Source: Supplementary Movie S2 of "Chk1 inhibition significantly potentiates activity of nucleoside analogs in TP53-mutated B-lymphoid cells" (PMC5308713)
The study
The authors combine SCH900776, an inhibitor of the checkpoint kinase Chk1, with nucleoside analogs such as fludarabine in B-cell leukemia and lymphoma cells, and test how the cells respond.

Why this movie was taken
To watch division directly in living MEC-1 cells, a TP53-mutated human chronic lymphocytic leukemia line. If this is S2, cells had 2 h of SCH900776 (200 nM), then 36 h with fludarabine (5 µg/ml), before recording. Single grey panel, label-free coherence-controlled holographic microscopy (Q-PHASE); there is no fluorescent marker. The method measures quantitative phase, which reflects cell mass; darker probably means more mass, but no grey scale is given. The printed clock runs from 00:00 m to 06:30 m, apparently minutes:seconds, though hours:minutes is not excluded; many frames are repeats. Scale bar 10 µm.

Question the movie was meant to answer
How does division proceed in these cells, in its appearance, timing and sharing of mass, and what do the cells look like during and after it?

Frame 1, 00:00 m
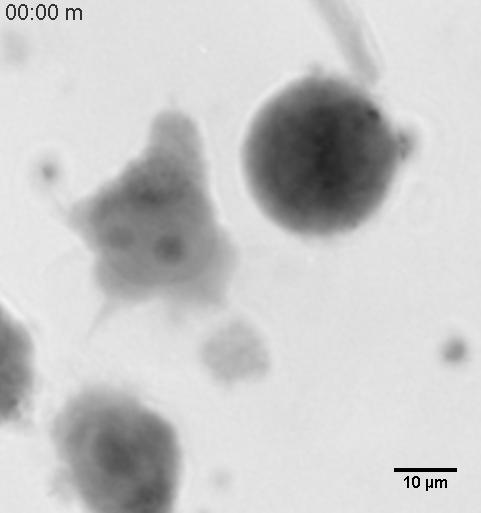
These are MEC-1 cells, a human leukemic B-cell line with mutated TP53. To divide, such a cell copies its DNA, rounds up under a tense actomyosin cortex, aligns its chromosomes on a spindle, then cleaves into two daughters of similar mass. The paper asks how this fails when fludarabine disturbs DNA synthesis and Chk1, which normally holds back CDK1 until replication is finished, is inhibited. This recording is most likely the reference: the supplements list a standard mitosis in untreated cells and an aberrant one in treated cells, and it is the companion movie whose cell erupts in blebs after a putative metaphase plate. The frames themselves carry no treatment label.

Two states sit side by side. One cell is a smooth sphere, probably rounded for mitosis. It is about 14 µm across if the companion movie's scaling applies; the printed bar would make it 24 µm and is probably wrong. Its denser central band could be chromosomes gathered on a plate seen edge-on, but a sphere is also thickest in the middle, so this is a guess. Its neighbour is in interphase: it lies flat, extends a blunt lobe and thin processes, and holds two compact dense bodies, most likely nucleoli, which normally disassemble in mitosis. The cell below also has a dense central body and looks non-mitotic. No furrow is visible yet, and small particles nearby may be cell fragments.

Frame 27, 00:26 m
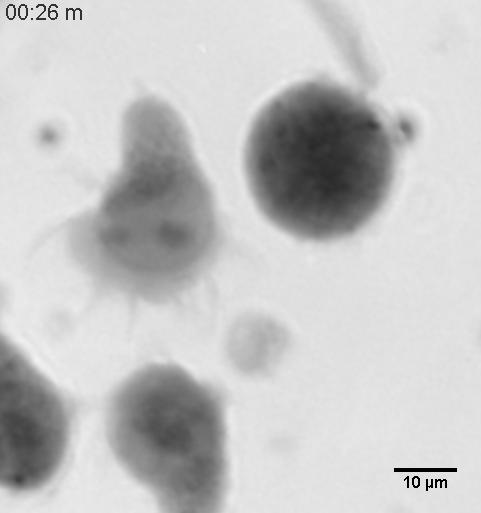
The round cell is still holding its spherical shape, with no furrow or elongation, as expected if a tense cortex keeps it rounded before anaphase. Its central band has become broader and more mottled. A chromosome plate could have tilted or its chromosomes could be less well aligned, but internal mass shifting in a thick sphere would look similar, so the mitotic stage stays open.

The interphase neighbour is remodelling its actin edge: it draws in its side corners, pushes its blunt lobe outward, and leaves thin straight fibres at its base, probably retraction fibres. Its rounded nuclear outline and two nucleoli persist, so it is not entering mitosis.

The cell below is crawling: it has moved about 5 µm while changing shape, whereas the round cell stayed put. In 26 seconds that is roughly 11 µm/min, a plausible pace for an amoeboid lymphoid cell, and MEC-1 cells are known to migrate actively with a uropod (PMC9763939). This fits a minutes:seconds clock; in 26 minutes the cell would hardly be moving. Some passive displacement by flow remains possible.

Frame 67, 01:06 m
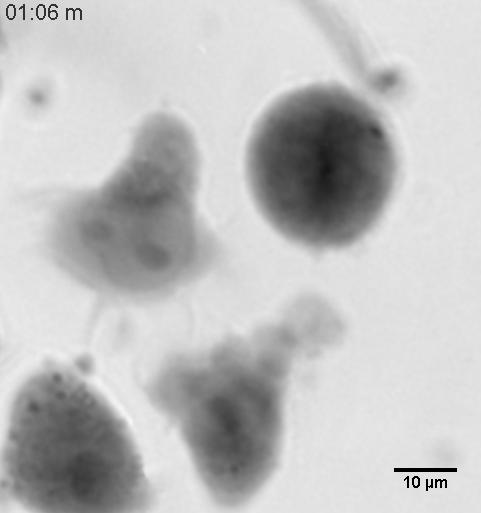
The round cell has probably brought its chromosomes onto a metaphase plate. Its diffuse central mass has steadily resolved into a narrow, dense bar across the middle, present from about 00:39 and sharper since. A sphere's thickness alone would not produce so narrow a bar, so the mitotic reading gains support. Chromosomes may have aligned, or an existing plate turned edge-on. The bar suggests a bipolar spindle lying at right angles to it. The cell lengthens only slightly, along the bar rather than the presumed spindle axis, and has no furrow, so anaphase is not evident.

The interphase neighbour keeps both nucleoli while its nucleus turns or deforms and its base respreads. The cell below keeps a tapered rear while its broad front repeatedly puts out and withdraws rounded protrusions, probably blebs or actin-driven lobes; the latest reaches the pale body nearby. The large cell at the field's edge has moved further into view, carrying small dense granules, possibly lipid droplets or vesicles. At about 01:04 these three neighbours jerk the same way together by just under 1 µm while the round cell stays put, so part of their movement is passive, from flow or a shift of the support.

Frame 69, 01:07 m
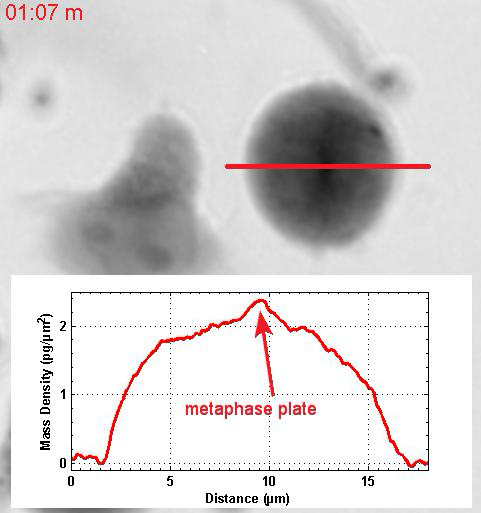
The dividing cell shows no new event over this single clock step: it remains round, unfurrowed and unseparated, so it is still before visible anaphase. The authors label its dense bar as a metaphase plate, strengthening the earlier reading and confirming that darker means more mass. Their profile peaks at about 2.4 pg/µm² and stands roughly 0.3 to 0.4 above its shoulders over about 2.5 µm, as expected for condensed chromosomes seen edge-on. The plate lies near the cell's midpoint, suggesting balanced spindle forces. One shoulder holds more mass than the other, but a single line cannot predict the daughters' shares.

The profile makes the cell about 15 µm wide, where the printed bar would give roughly 24 µm. The profile is the more credible: its sampling matches that of the companion movie, where profile and bar agree, and 15 µm suits a rounded lymphoid cell.

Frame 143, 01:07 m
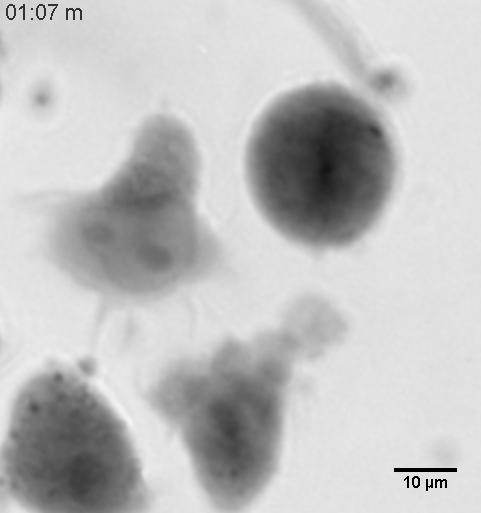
The dividing cell has not advanced. The clock still reads 01:07 and the cells match in outline and internal pattern, so this is the same moment with the mass profile removed, and it adds nothing about how long metaphase lasts. The cell remains round and unfurrowed, with one dense plate and no sign of two separating chromosome masses.

The neighbours, now uncovered, show the contrast with interphase. The spread cell keeps two nucleoli and stays anchored by thin basal fibres. The cell below has several blunt lobes at its broad front, one touching or overlapping the pale body, while its rear stays tapered. Its dense central streak resembles a plate, but its irregular, polarised shape argues against metaphase; a thick or folded nucleus is more likely. The large granular cell has a smooth edge and scattered dense granules, which alone do not indicate drug damage or death.

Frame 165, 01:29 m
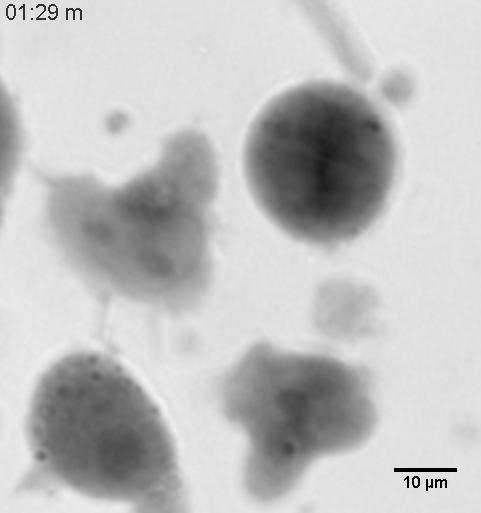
The dividing cell is still held in metaphase. Its dense chromosome bar stays near the middle, the sphere keeps its size, and neither a furrow nor two separating masses appear. Faint streaks now cross the bar at a steep angle; they could be spindle-related or uneven cytoplasm, and phase imaging cannot tell which. The bar has lasted about 50 seconds if the clock reads minutes:seconds, an unremarkable stretch of metaphase, so nothing here suggests a checkpoint delay.

The cell below is changing direction, probably by bleb-driven amoeboid movement. Its contact with the pale body is lost without uptake. A smooth, pale lobe then swells at its front and is absorbed into the cell body, before a new lobe bulges from the side and broadens as denser cytoplasm fills in behind it. The old rear persists as a blunt tail, resembling a uropod.

The interphase neighbour bends its lobe and spreads a corner, with both nucleoli intact. The granular cell moves further into view, with thin flat extensions at its base.

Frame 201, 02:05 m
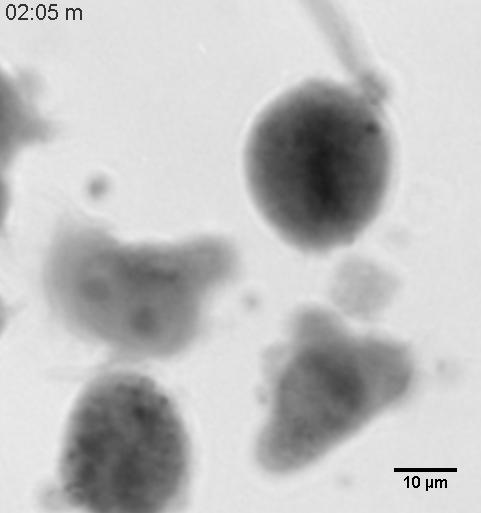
The dividing cell is still in metaphase, with one dense chromosome bar, no separated masses and no furrow. It lengthens slightly along the plate, to about 1.2 times its width, not along the presumed spindle axis, so this is not anaphase elongation. The bar has now lasted about 86 seconds, ordinary for human metaphase.

The interphase neighbour is migrating: both nucleoli travel about 5 µm in 36 seconds toward the granular cell, a lymphoid crawling pace. The basal fibres I called retraction fibres lie on this advancing side, so they are more likely exploratory or anchoring processes. A smooth, pale bleb bulges from its flank within about 4 seconds and is reabsorbed over the next 10 to 12, probably by cortical actin rebuilding and contracting. Blebs elsewhere retract over 1 to 2 minutes (PMC4632591), so this one is brisk in seconds but would be far too slow in minutes. The longer lobe swings sideways.

The lower cell broadens its front, then raises another lobe. Its central streak resolves for a time into a rounded nucleus with one dense, nucleolus-like body, supporting interphase. The granular cell looks rounder and more mottled, possibly through thickening.

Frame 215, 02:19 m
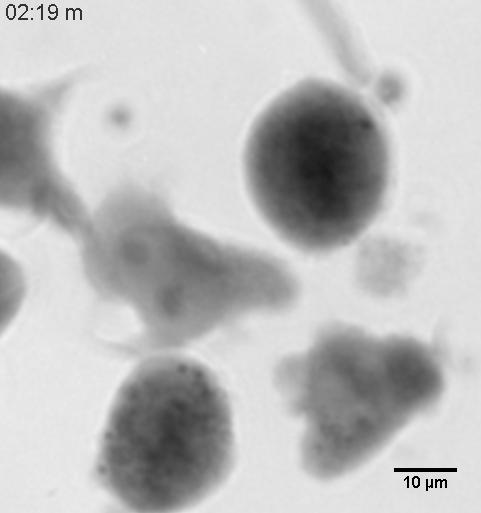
The dividing cell is probably beginning anaphase. From about 02:12 its sharp chromosome bar starts to widen along the presumed spindle axis, from roughly 1.6 to over 2 µm, and loses definition. Sister chromosomes starting to part would broaden a plate like this; a plate tilting with the spindle could also do so. There is still one mass and no furrow, so separation is not yet resolved. If this is the onset, the edge-on plate had lasted about 95 seconds.

The interphase neighbour draws out its lobe beside the dividing cell, then jerks about 2.5 µm in two seconds as an incoming cell's process touches or overlaps it. The granular cell shifts about 1 µm the same way, while the dividing and lower cells stay put. This is too sudden for crawling and too local for stage drift; a pull, or the release of an adhesion, is more likely.

The lower cell withdraws its front lobe, blebs from its flank and gathers mass in its opposite corner. The granular cell moves into fuller view and becomes denser centrally, probably by thickening.

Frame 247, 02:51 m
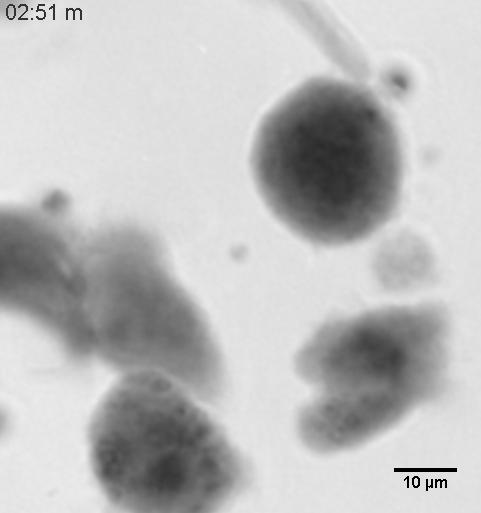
The dividing cell is probably in early anaphase. The dense ridge keeps widening along the spindle axis, from about 2 to nearly 4 µm, while its peak density falls by roughly 8 percent and the cell's total mass stays constant, so material is being redistributed, as when sister sets draw apart. The cell also shortens slightly along the old plate. The two sets are still too close to resolve in a thick sphere, and a tilting plate is not fully excluded. There is no furrow.

The incoming cell widens its thin process into a broad contact with the interphase neighbour. A dense band grows along their border by 02:46, then vanishes by 02:51, leaving a paler seam. Phase adds where cells overlap, so one edge probably slid over the other and withdrew; nothing indicates fusion. The neighbour swings its lobe from the dividing cell toward the granular cell, trailing fine retraction fibres. Its nucleoli blur late, probably through thickening.

The granular cell shifts granules to one flank, then bulges opposite; a dense, nucleolus-like body appears, favouring interphase. The lower cell disperses its dense corner and blebs toward the pale body.

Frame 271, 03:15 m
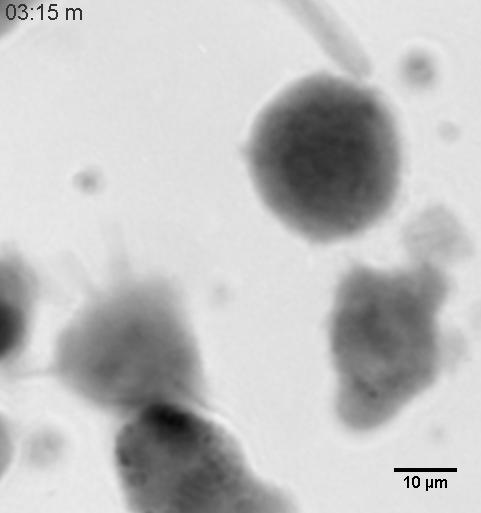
The dividing cell's chromosome mass is still spreading along the spindle axis, now nearly 6 µm wide with a flattened top, so the early-anaphase reading strengthens: a plate that merely tilted would not be expected to keep widening this steadily. The cell is also losing its elongation along the old plate and becoming nearly as long in the spindle direction. Two separate sets are not yet resolved. From about 02:59 it keeps a small pointed spike on one flank, perhaps a retraction fibre or local cortical protrusion; without matching ingression it is not a furrow.

The incoming cell and the interphase neighbour separate. Their broad contact narrows to a dense bridge by 03:03 and parts by 03:11, leaving a thin thread on the neighbour, so contact was adhesive and fusion did not occur. The neighbour withdraws its upper edge, leaving fine retraction fibres; its two nucleoli are distinct again, so their earlier blurring was temporary.

The granular cell extends a broad lobe away from the neighbour, then a dense cap appears at their border by 03:15, from overlap or local thickening. The lower cell closes its cleft, fills a new flank bleb with denser cytoplasm and reaches the pale body, without visible uptake.

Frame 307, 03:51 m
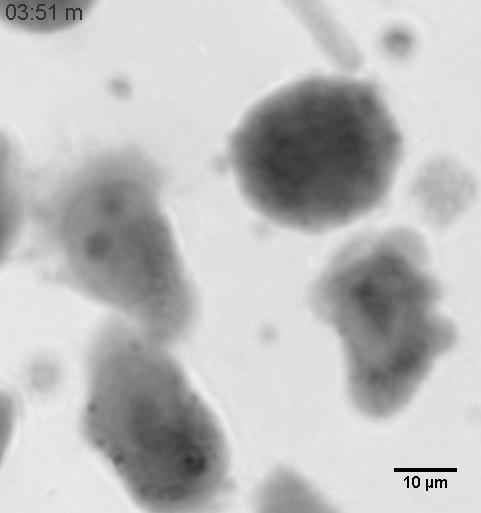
The dividing cell is separating its chromosomes. The flat-topped mass divides into two faint concentrations, about 5 µm apart at 03:40 and 6 µm by 03:51, with a barely paler zone between. The cell's long axis swings from the old plate to the spindle axis: it is now about 1.14 times longer in that direction, as anaphase spindle elongation would produce. Each set is blurred by thick cytoplasm, and small projections on opposite flanks have no matching ingression, so cytokinesis is not visible.

The interphase neighbour crawls away from the granular cell, probably by actin-driven spreading: a broad, thin front advances, the nucleus follows, and the rear stretches into a neck. Its nucleus travels roughly 8 to 10 µm in about 36 seconds, brisk for a lymphoid cell. The dense cap becomes a narrow junction that fades and returns, then gives way to a paler border by 03:51, supporting overlap and adhesion over stored mass. The granular cell retracts its outward lobe and extends a pale one after the neighbour, its granules mostly behind.

The lower cell blebs from several sides without settling on one front, and separates from the pale body without uptake.

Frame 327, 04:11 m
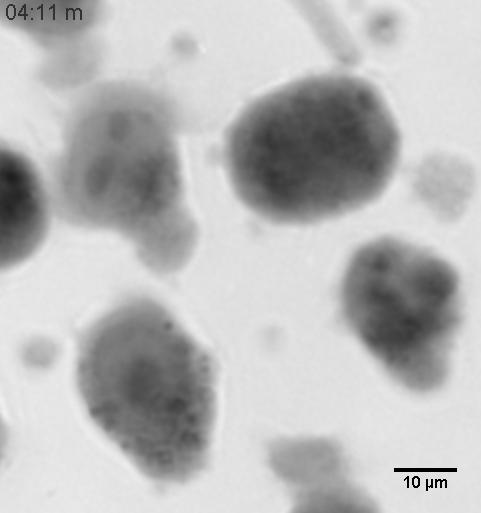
The dividing cell is in anaphase and stretching along its spindle. Its aspect ratio rises from about 1.14 to 1.25 as its opposite sides flatten, while the two faint chromosome masses move from about 6 to 7 µm apart toward its ends. Spindle elongation pushing the sets outward would do both at once. There is still no furrow, and each set remains mottled and poorly outlined.

The interphase neighbour breaks from the granular cell by about 04:04. Freed, its stretched rear recoils into a smooth, pale knob behind a neck, probably a contracting uropod or a bleb. Its nucleoli advance about 6 µm, while its front spreads a thin sheet toward the dividing cell. The lower nucleolus elongates, suggesting that the nucleus is turning or squeezed. Another cell, smooth-edged and dense, moves in beside it and makes broad contact; its stage is unclear.

The granular cell withdraws its front and becomes smoother, keeping one nucleolus-like body. The lower cell sheds or reabsorbs its pale flank blebs, then draws in and thickens into dense lobes with a blunt tail.

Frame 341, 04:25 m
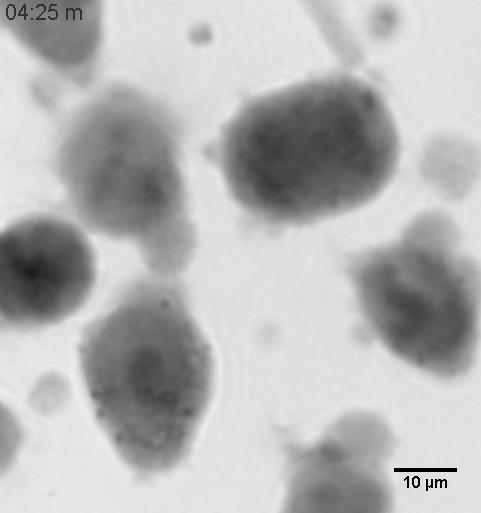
The dividing cell keeps elongating gently in anaphase. Its aspect ratio rises from about 1.25 to 1.32 and its chromosome masses move from about 7 to nearly 8 µm apart, while its sides flatten into a barrel. Denser material now lies toward both ends with a slightly paler middle. Short projections persist on several flanks, without matching ingression, so the furrow has not started.

The dense newcomer slides about 6 to 7 µm around the interphase neighbour while staying smooth and round. With no visible front or tail, it was probably carried or rolled. Its dark core lightens as its rim sharpens, suggesting settling or flattening, though focus may contribute.

The interphase neighbour spreads its thin front sideways until about 04:18, then withdraws it. Its nucleoli blur as the cell becomes more compact, as in an earlier, reversible episode. Its knob persists, and the granular cell extends a pale lobe that meets or nearly meets it by 04:25, so their separation was brief.

The lower cell repolarises: pale blebs swell opposite its old tail, which is absorbed into the body.

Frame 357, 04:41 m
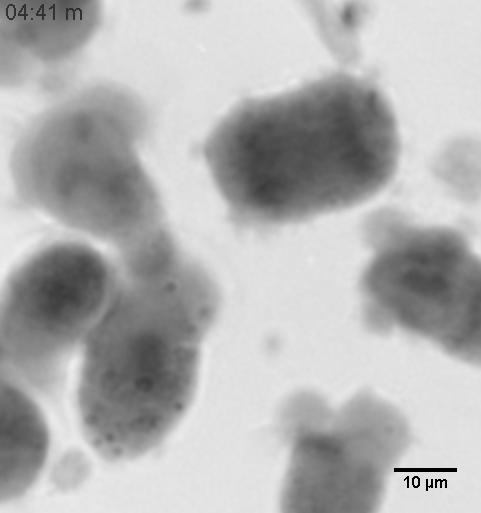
The dividing cell elongates faster, becoming about 8 percent longer while narrowing slightly, and one side flattens with a shallow dip. Its two chromosome sets are now about 8.5 µm apart, with a clearly paler middle. Since they first became distinct, they have parted at about 3 µm per minute if the clock reads minutes:seconds. Poleward chromosome movement plus spindle elongation would give such a rate; spindles of human RPE-1 cells elongate at about 2.4 µm per minute (PMC8098747). No paired furrow exists yet.

The dense newcomer stops being a sphere: from about 04:33 it spreads a paler, thinner skirt while its core stays thick, and its edge presses against the granular cell. Adhesion and actin-driven spreading probably explain this.

The interphase neighbour moves its nucleus away, drawing its rear knob into a neck that still overlaps the granular cell, consistent with adhesion. The granular cell swells a lobe beside it, and granules enter.

The cell below the dividing cell fills its bleb with dense cytoplasm by 04:28, absorbs it by 04:36, then blebs elsewhere, repeating its bleb-driven remodelling.

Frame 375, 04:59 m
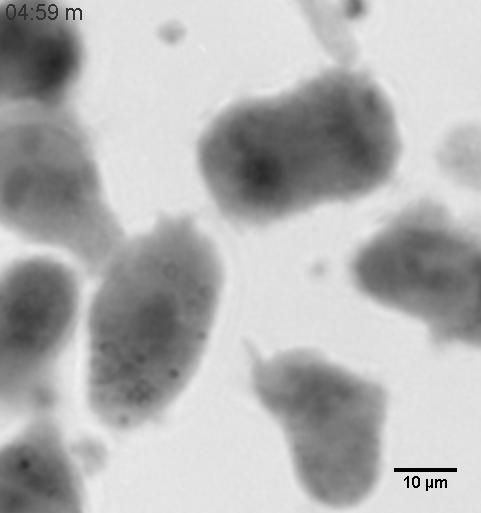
The dividing cell is well into anaphase and is starting to furrow. Its chromosome sets reach about 9 µm apart; a compact dense mass appears in one half by 04:44 and persists, facing a broader mass in the other half across a paler middle. Shallow dips now lie on both flanks, so a waist is forming between them, as expected when the anaphase spindle directs RhoA and myosin to contract the equatorial cortex. This comes about two and a half minutes after the plate began to widen. One mass looks more compact, but tilt or thickness could cause that, so unequal chromosome sharing cannot be claimed.

The interphase neighbour slides away, its rear tapering against the granular cell, while another dense cell makes contact at its front. Its nuclear outline and nucleoli sharpen. The granular cell pushes out a blunt, pale knob from 04:47, then broadens and shortens it.

The cell right of the granular cell and below the dividing one swells round blebs by 04:47, then replaces one with a dense lobe. Lower down, another cell's paired blebs collapse into a ragged edge and fill with denser cytoplasm as its body advances, consistent with bleb-driven movement.

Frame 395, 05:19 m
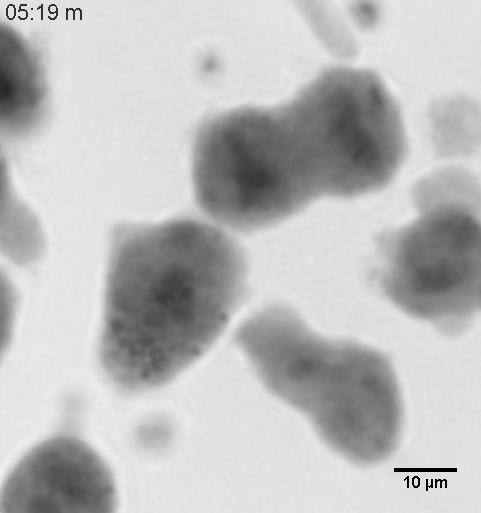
The dividing cell is now clearly cleaving. Dips on both flanks have deepened into paired furrows, leaving a broad waist, about eight-tenths of the lobes' width, between two lobes of similar size, probably as an actomyosin ring tightens. The dense masses move from about 9 to 10.5 µm apart and both now look like bars across the division axis, as expected for separating chromosome sets. The left mass no longer looks so much more compact, so its earlier shape was probably tilt. About 20 seconds of ingression leave a wide cytoplasmic link, a furrow only just under way. Lagging chromosomes can't be read here.

The interphase neighbour detaches from the granular cell by about 05:09 and crawls off behind a blunt rear. The granular cell smooths its ragged end, forms a transient dense cap there, then spreads a thin corner beside the dividing cell. The lowest cell reverses polarity: its tapered tail swells into a blunt lobe by 05:16 and its far end follows. The right-hand cell keeps blebbing.

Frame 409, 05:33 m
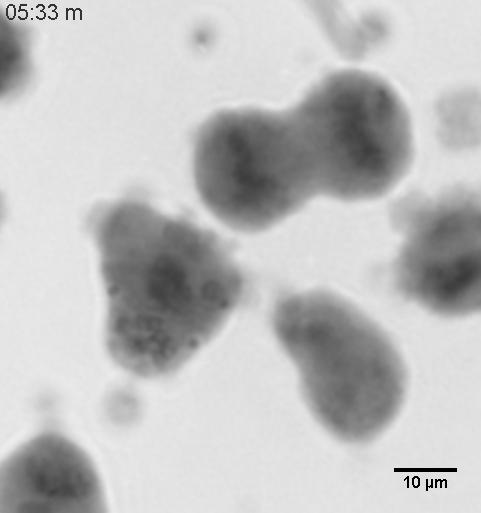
The dividing cell is continuing cleavage, with its two chromosome sets still edging apart, from about 10.5 to 11 µm, while the cell's ends hardly shift outward. Most of the separation has therefore already happened. The future daughters lose their corners and round up, probably under cortical tension, and the waist narrows by about a tenth. A wide cytoplasmic bridge persists some 34 seconds after furrowing began. No dense strand is resolved across it, though fine chromatin bridges could be missed.

The lowest cell completes its reversal: its nucleolus-like body moves into the new front lobe, the waist fills on one side, and the far end draws in, so the whole cell shortens. The granular cell draws back from the dividing cell, swells a pale bleb by 05:26, then partly refills it and roughens its edge. The right-hand cell absorbs its large bleb.

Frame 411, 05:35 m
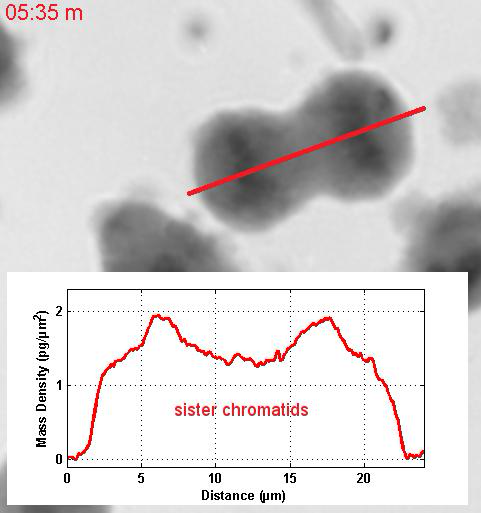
The dividing cell has split its chromosomes into two sets. The authors label the two dense bars as sister chromatids, confirming the anaphase reading. The cell's shape barely changes over these two seconds, so the new information comes from the mass profile.

The profile peaks near 1.95 and 1.9 pg/µm², against about 2.4 for the single metaphase plate, as expected when a plate divides in two, though the cell thinning as it elongates would also lower it. The peaks lie about 11.5 µm apart, each roughly 4.5 to 5 µm from its pole, consistent with a balanced spindle. The waist still holds about 1.3 pg/µm², so thick cytoplasm joins the daughters. Its small bumps are no evidence of a chromatin bridge, and similar peaks along one line do not by themselves prove equal sharing of chromosomes or mass.

The profile again samples the image much as the metaphase profile did, so both support the smaller size of this cell rather than the printed bar.

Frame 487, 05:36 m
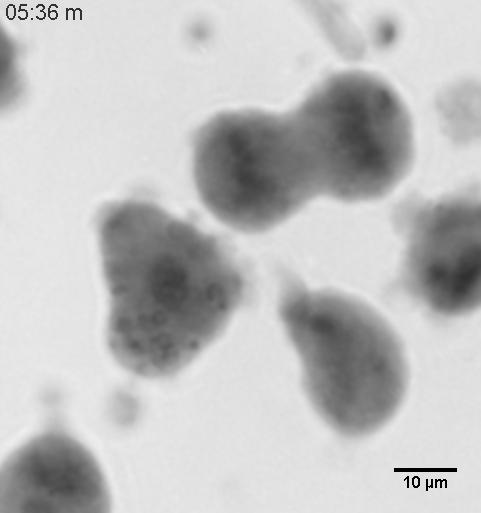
The dividing cell is still in late anaphase with cleavage under way, and does not visibly advance over this single clock step. With the profile line gone, both chromosome sets can be followed along their length: two dense, nearly parallel bars lying across the division axis, as expected when sister sets move apart on one bipolar spindle. No dense strand is resolved between them, though a fine chromatin bridge could be hidden in the thick cytoplasm. The waist remains about seven-tenths as wide as the daughter lobes, so cytokinesis is far from complete.

The uncovered neighbours remain non-mitotic in appearance. The granular cell keeps its nucleolus-like body, and some granules look ring-shaped, which suggests vesicles or droplets, although defocus can also make rings. The cell to its right is smooth and egg-shaped, with a dense body near its narrow end and a pale tip beyond, probably a bleb or thin protrusion. Because the profile hid these cells, when these features arose cannot be judged.

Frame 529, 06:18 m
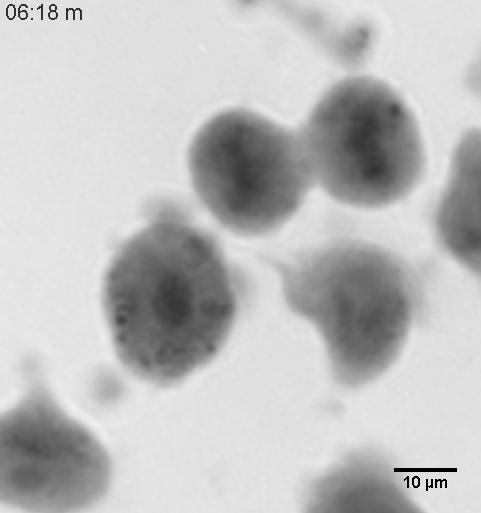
The dividing cell is closing its cleavage furrow, probably as the actomyosin ring keeps tightening. Its waist narrows from about seven-tenths to half the daughters' width, and both daughters round up. Their outer ends move apart by only about 1 µm and the chromosome sets by about half a micrometre, to nearly 12 µm, so chromosome movement has probably largely ended. Both sets stay dense, with no clear nuclear envelope or nucleolus. A broad bridge remains about 80 seconds after furrowing began, so cytokinesis is still in progress. A dense dot near the right daughter's cortex sharpens. A dot has sat at this part of the cortex since the start, blurring at times, so if it is one body it was not made by this anaphase; it could be a droplet or a chromosome that never aligned.

The granular cell rounds up and blebs beside the dividing cell while its granules line its periphery. Its nucleolus-like body persists, arguing against mitotic rounding. The cell to its right shifts dense material from its narrow end to its opposite flank, then broadens and grows paler, probably by spreading, with thin processes still anchoring its tip. The far-right cell swells a large bleb by 05:50, then loses it.

